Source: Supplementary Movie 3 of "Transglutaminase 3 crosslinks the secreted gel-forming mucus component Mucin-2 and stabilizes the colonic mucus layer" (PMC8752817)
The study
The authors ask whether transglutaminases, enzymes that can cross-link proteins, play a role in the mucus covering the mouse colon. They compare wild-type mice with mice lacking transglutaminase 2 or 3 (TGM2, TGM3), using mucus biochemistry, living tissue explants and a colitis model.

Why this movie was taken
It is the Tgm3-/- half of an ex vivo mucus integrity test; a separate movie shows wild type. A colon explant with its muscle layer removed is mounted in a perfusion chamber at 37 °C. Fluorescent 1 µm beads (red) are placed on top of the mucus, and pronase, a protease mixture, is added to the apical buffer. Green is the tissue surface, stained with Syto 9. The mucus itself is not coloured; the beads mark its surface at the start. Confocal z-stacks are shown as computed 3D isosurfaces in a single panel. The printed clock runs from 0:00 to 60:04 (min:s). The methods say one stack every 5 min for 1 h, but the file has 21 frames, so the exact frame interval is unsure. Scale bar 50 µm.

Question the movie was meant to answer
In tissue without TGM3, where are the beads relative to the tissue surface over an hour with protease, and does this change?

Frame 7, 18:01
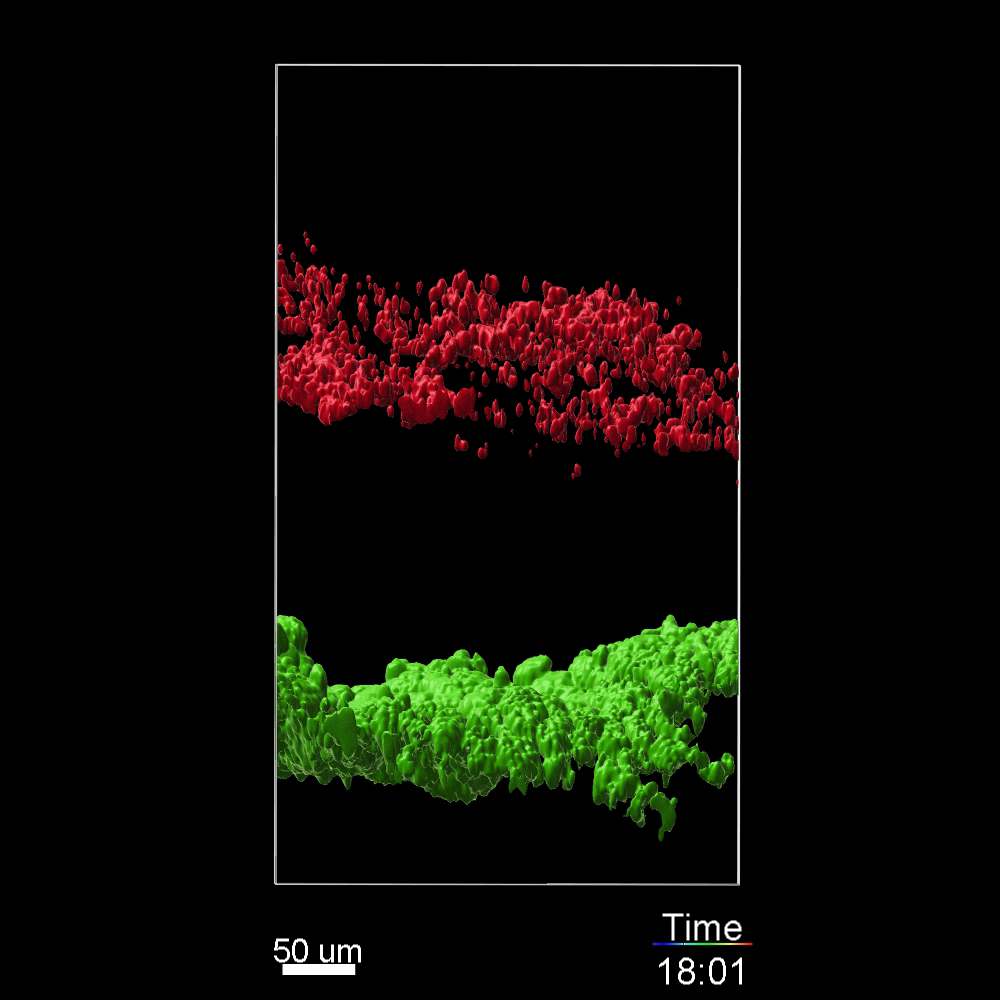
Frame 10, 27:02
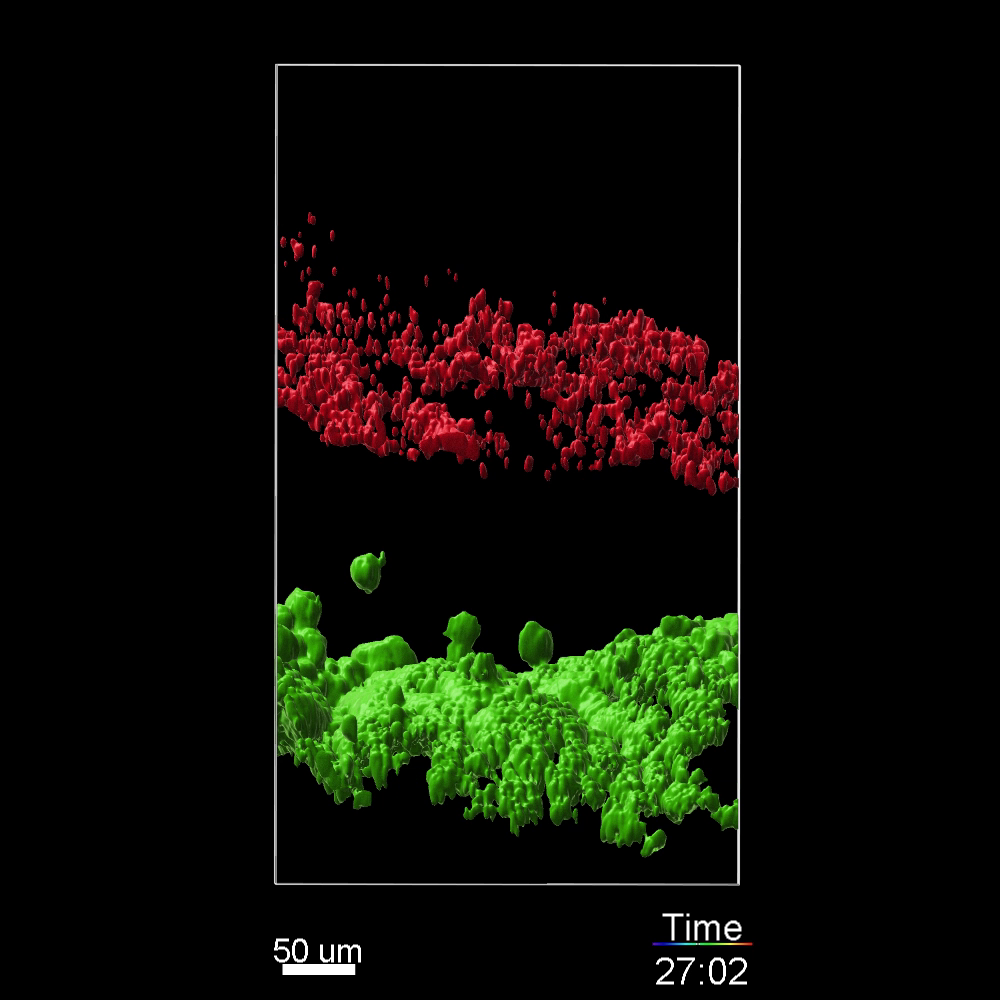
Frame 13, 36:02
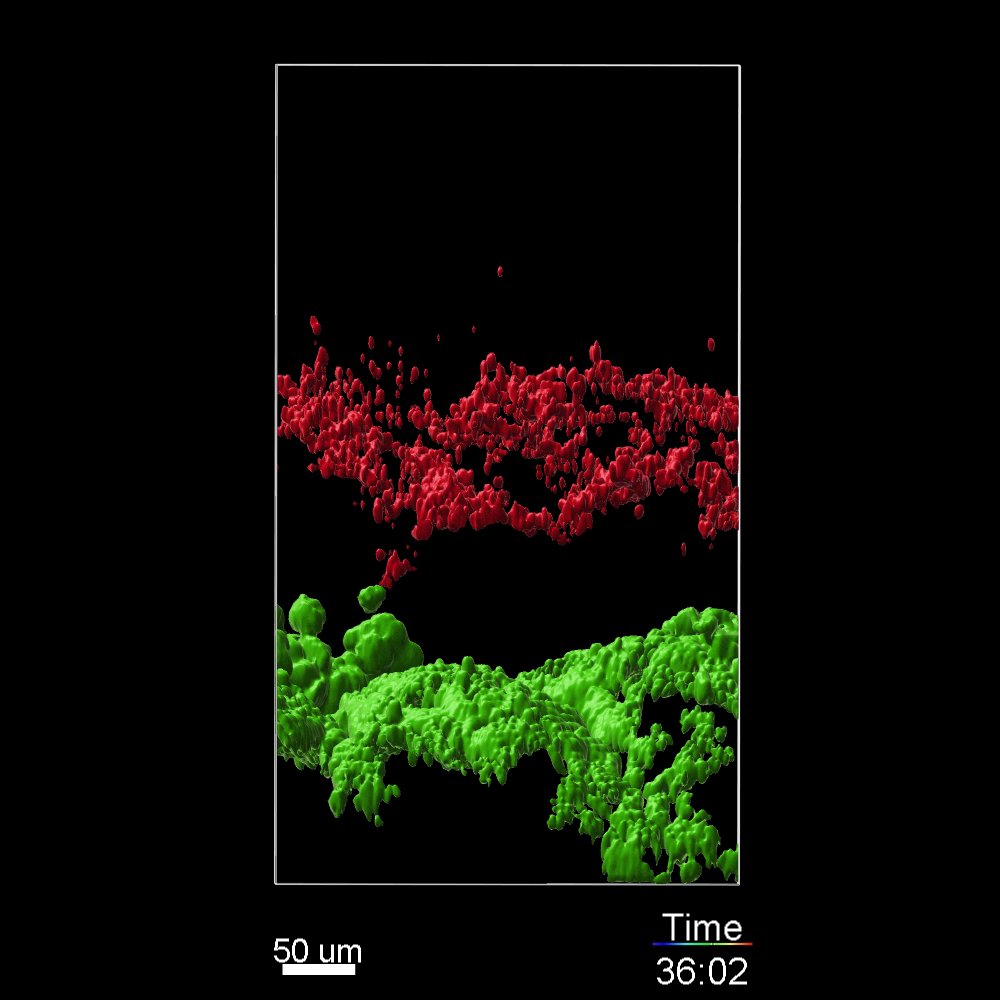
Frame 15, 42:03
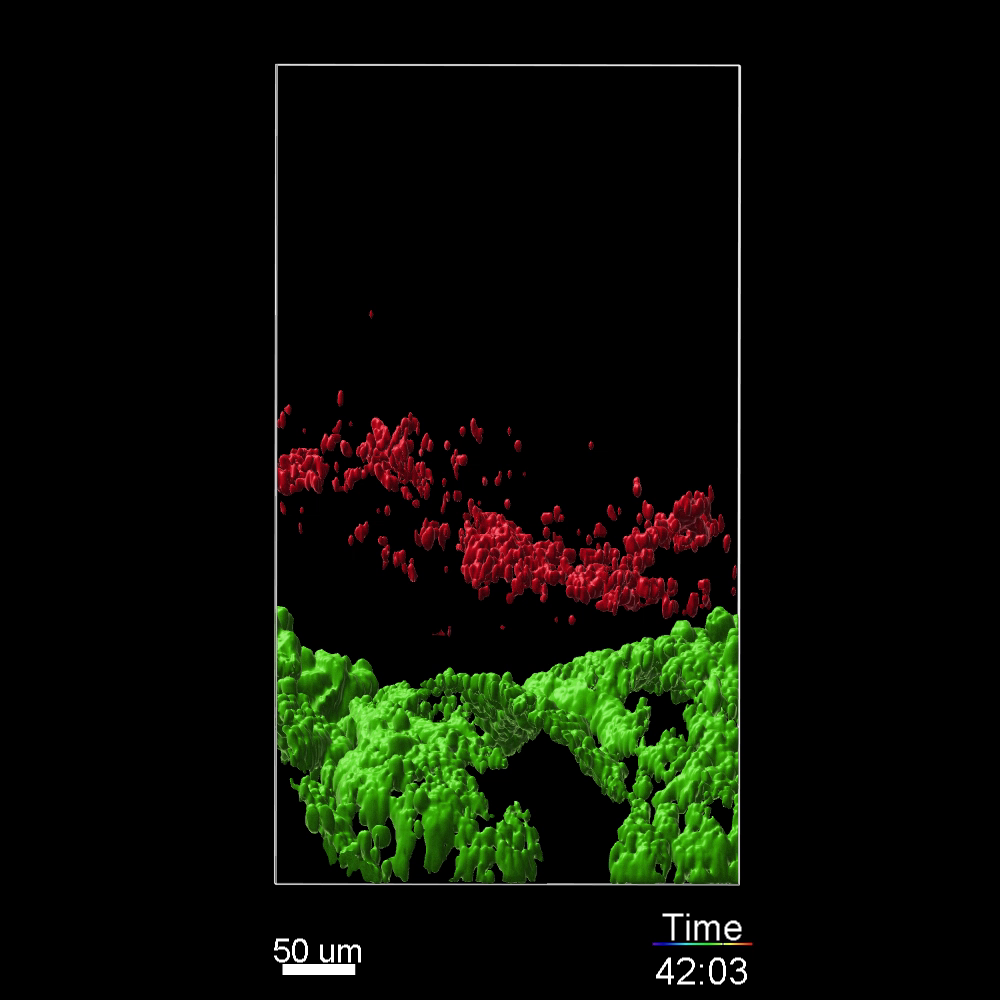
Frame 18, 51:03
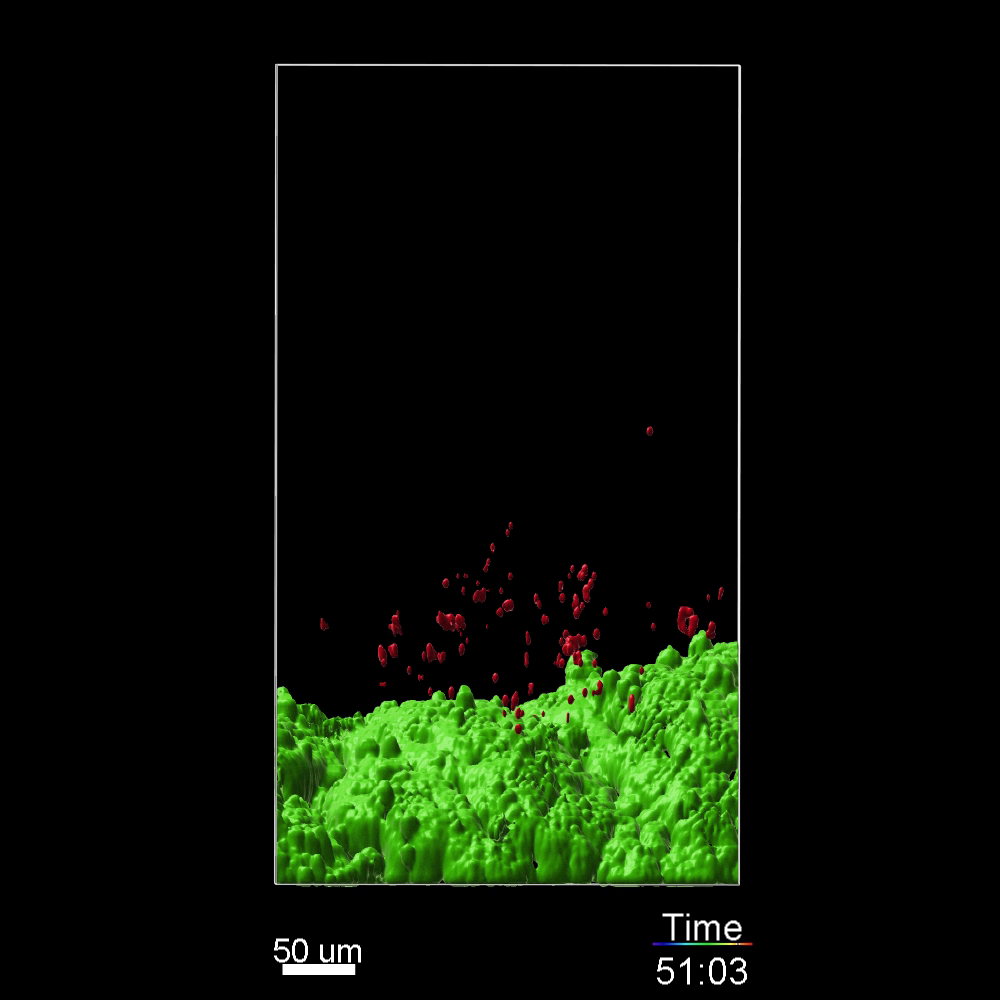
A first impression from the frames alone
Beads descend faster than single 1 µm beads should settle, so a moving gel or flow probably carries them. Seen: the lower edge of the sheet drops about 45-70 µm between 36 and 42 min while keeping bands, voids and clumps. That is roughly 7-12 µm/min. Established physics: if the beads are polystyrene (material not stated), a single 1 µm bead in watery buffer at 37 °C should sink only about 2 µm/min, and more slowly in residual gel. Inference: the descent is not simply beads falling through dissolved mucus. The gel or large bead-mucus clumps collapse, or flow drags them. A gel that only lost cross-links would be expected to swell, so a sinking sheet suggests loss of material, loss of attachment or shear. This changes what the bead assay reports: mechanical failure of the layer rather than pore opening.

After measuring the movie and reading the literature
Beads first sink together as one sheet
In one protease-treated colon explant lacking TGM3, beads on the mucus first come down as a sheet that largely keeps its pattern, so they are probably carried by weakening mucus and not falling one by one, and they are then moved sideways and lost; the source paper already reports the thinning and the wash-away.

What carried the beads cannot be tested directly here: mucus is unlabelled, there is no bead-only chamber, and only one Tgm3-/- movie is supplied.

The drop the first reader saw is real in 2 of 3 lanes. From 36 to 42 min the lower edge of the bead sheet falls 48 and 62 µm mid-field and right, but 11 µm on the left. The quoted 7-12 µm/min is an edge speed. Tracked patches descend 3.5-3.7 µm/min at 27-33 min and 5.8 at 33-36 min, 3.9 relative to tissue. After 36 min only 10 of 33 patches can be followed, descending 3.7-6.9 µm/min while moving sideways 5.6-7.9. Beads then leave: red area falls elevenfold from 36 to 51 min.

Speed alone does not decide. A single polystyrene bead should sink 2.4-2.9 µm/min, and clusters faster. Scatter is a better test. Free beads would wander about 15 µm per axis between frames, and because sinking and diffusion share one drag, thicker fluid cannot rescue single-bead sinking. In 4 steps from 24 to 36 min, 37 of 40 patches keep their pattern better than any patch in a 15 µm scatter simulation, and 34 of 40 better than at 5 µm. The tracker recovers a known shift in 61 of 61 patches at 2 µm scatter and 0 of 61 at 15 µm. From 36 to 39 min only 1 of 11 patches passes, though shear would do this too.

Two results limit the claim. Only 24-51% of isolated small objects match the sheet's shift, against 4-6% by chance, and tracked pieces are about 9 µm, so single beads are not resolved. The claim is therefore about the main sheet. One detached green body also hangs above the tissue until 36 min as the sheet closes on it; a hidden stalk is possible.

I infer that most beads first ride a thinning gel or large aggregates, which then shear and leave. Collapse, erosion, slump and flow are not separated. Wild type keeps its pattern in 8 of 8 steps and does not sink to the tissue, but it also shifts sideways.

Fig. 3i plots this descent, and the text reports thinning and beads washed away and/or penetrating. Supplementary Fig. S4 shows normal exclusion without pronase. The nearest paper, using the same assay with EatA, describes beads settling in clusters and floating away. Only the scatter test and the two-phase timing are added, from one explant.

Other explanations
1. Single beads settling through dissolved mucus. For: 3.5 µm/min is only 1.2-1.5 times Stokes, and most isolated objects do not match the sheet's shift. Against: 37 of 40 sheet patches keep pattern beyond free diffusion. For the main sheet before 36 min 0.05; for stray beads then, and part of the beads after, 0.3.

2. Clusters or collective settling. For: pieces of about 9 µm; solid clusters of 2-3 µm would fall 6-15 µm/min; a cloud of 1,000 beads (assumed, not counted) could add 1-4; clusters are described in the EatA paper. Against: loose clusters of different size should separate, yet 34 of 40 patches beat 5 µm scatter. 0.2 before, 0.4 as a contributor after.

3. Flow or shear. For: 5.6-8.3 µm/min sideways after 36 min and bead loss. Against as sole cause: little sideways motion at 27-33 min. Fig. 2e shows buffer flow below the tissue and an apical pool, so a steady apical stream is not evident. Wild type also shifts sideways without sinking. 0.5 as a contributor after 36 min.

4. Stage drift or tissue rising. Explains 3-15 min, not 27-42 min. 0.05.

5. A sloped sheet sliding sideways, or beads being replaced, mimicking a drop. Can inflate edge speeds after 36 min. 0.7 as a contributor to the 7-12 µm/min.

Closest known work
PMC12775068, nearest (opened, passages). Same assay design: 1 µm beads, Syto 9, apical protease, LSM900, Imaris isosurfaces. EatA degrades humanised MUC2 mucus, bead-tissue distance falls, and "Beads were observed to settle in clusters and float away in the absence of the mucus layer". Same: thinning, clusters, bead loss. Differs: protease and mouse. Left as new here: only the scatter test and the split between an early joint descent and a later sideways phase, in one explant.

PMC2923597 (opened, passages). DSS shrinks mouse explant mucus to 53% in 15 min and 2 µm beads reach the epithelium. Differs: DSS, not protease.

PMC3656315 (opened, passages). Protease cleavage of MUC2 expected to dissolve the polymer; biochemistry, no bead tracking.

PMC11389797 (opened, passages). Beads mark explant mucus surface for thickness; no protease.

PMC12054374, PMC5434857, PMC7705071 (seen in searches, not opened): bacterial proteases acting on mucus.

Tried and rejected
- Speed against Stokes as proof: rejected; tracked speed at 27-33 min is only 1.2-1.5 times the single-bead value, and clusters could make up the gap.
- Pattern keeping as proof by itself: replaced by a diffusion simulation with controls.
- Test that went partly against: isolated small objects follow the sheet above chance but only 24-51% match. Claim narrowed to the main sheet.
- Single beads as the tracked unit: rejected, pieces are about 9 µm.
- Edge and median speeds as material speed after 36 min: rejected, sideways motion and bead loss.
- Single-shift tracking from frame 15 on: matches near the null, not used.
- Early sinking as mucus loss: rejected, shared with tissue.
- Low match after 36 min as proof of freed beads: rejected, since shear also lowers it.
- First script failed; one lane loop failed; both redone.

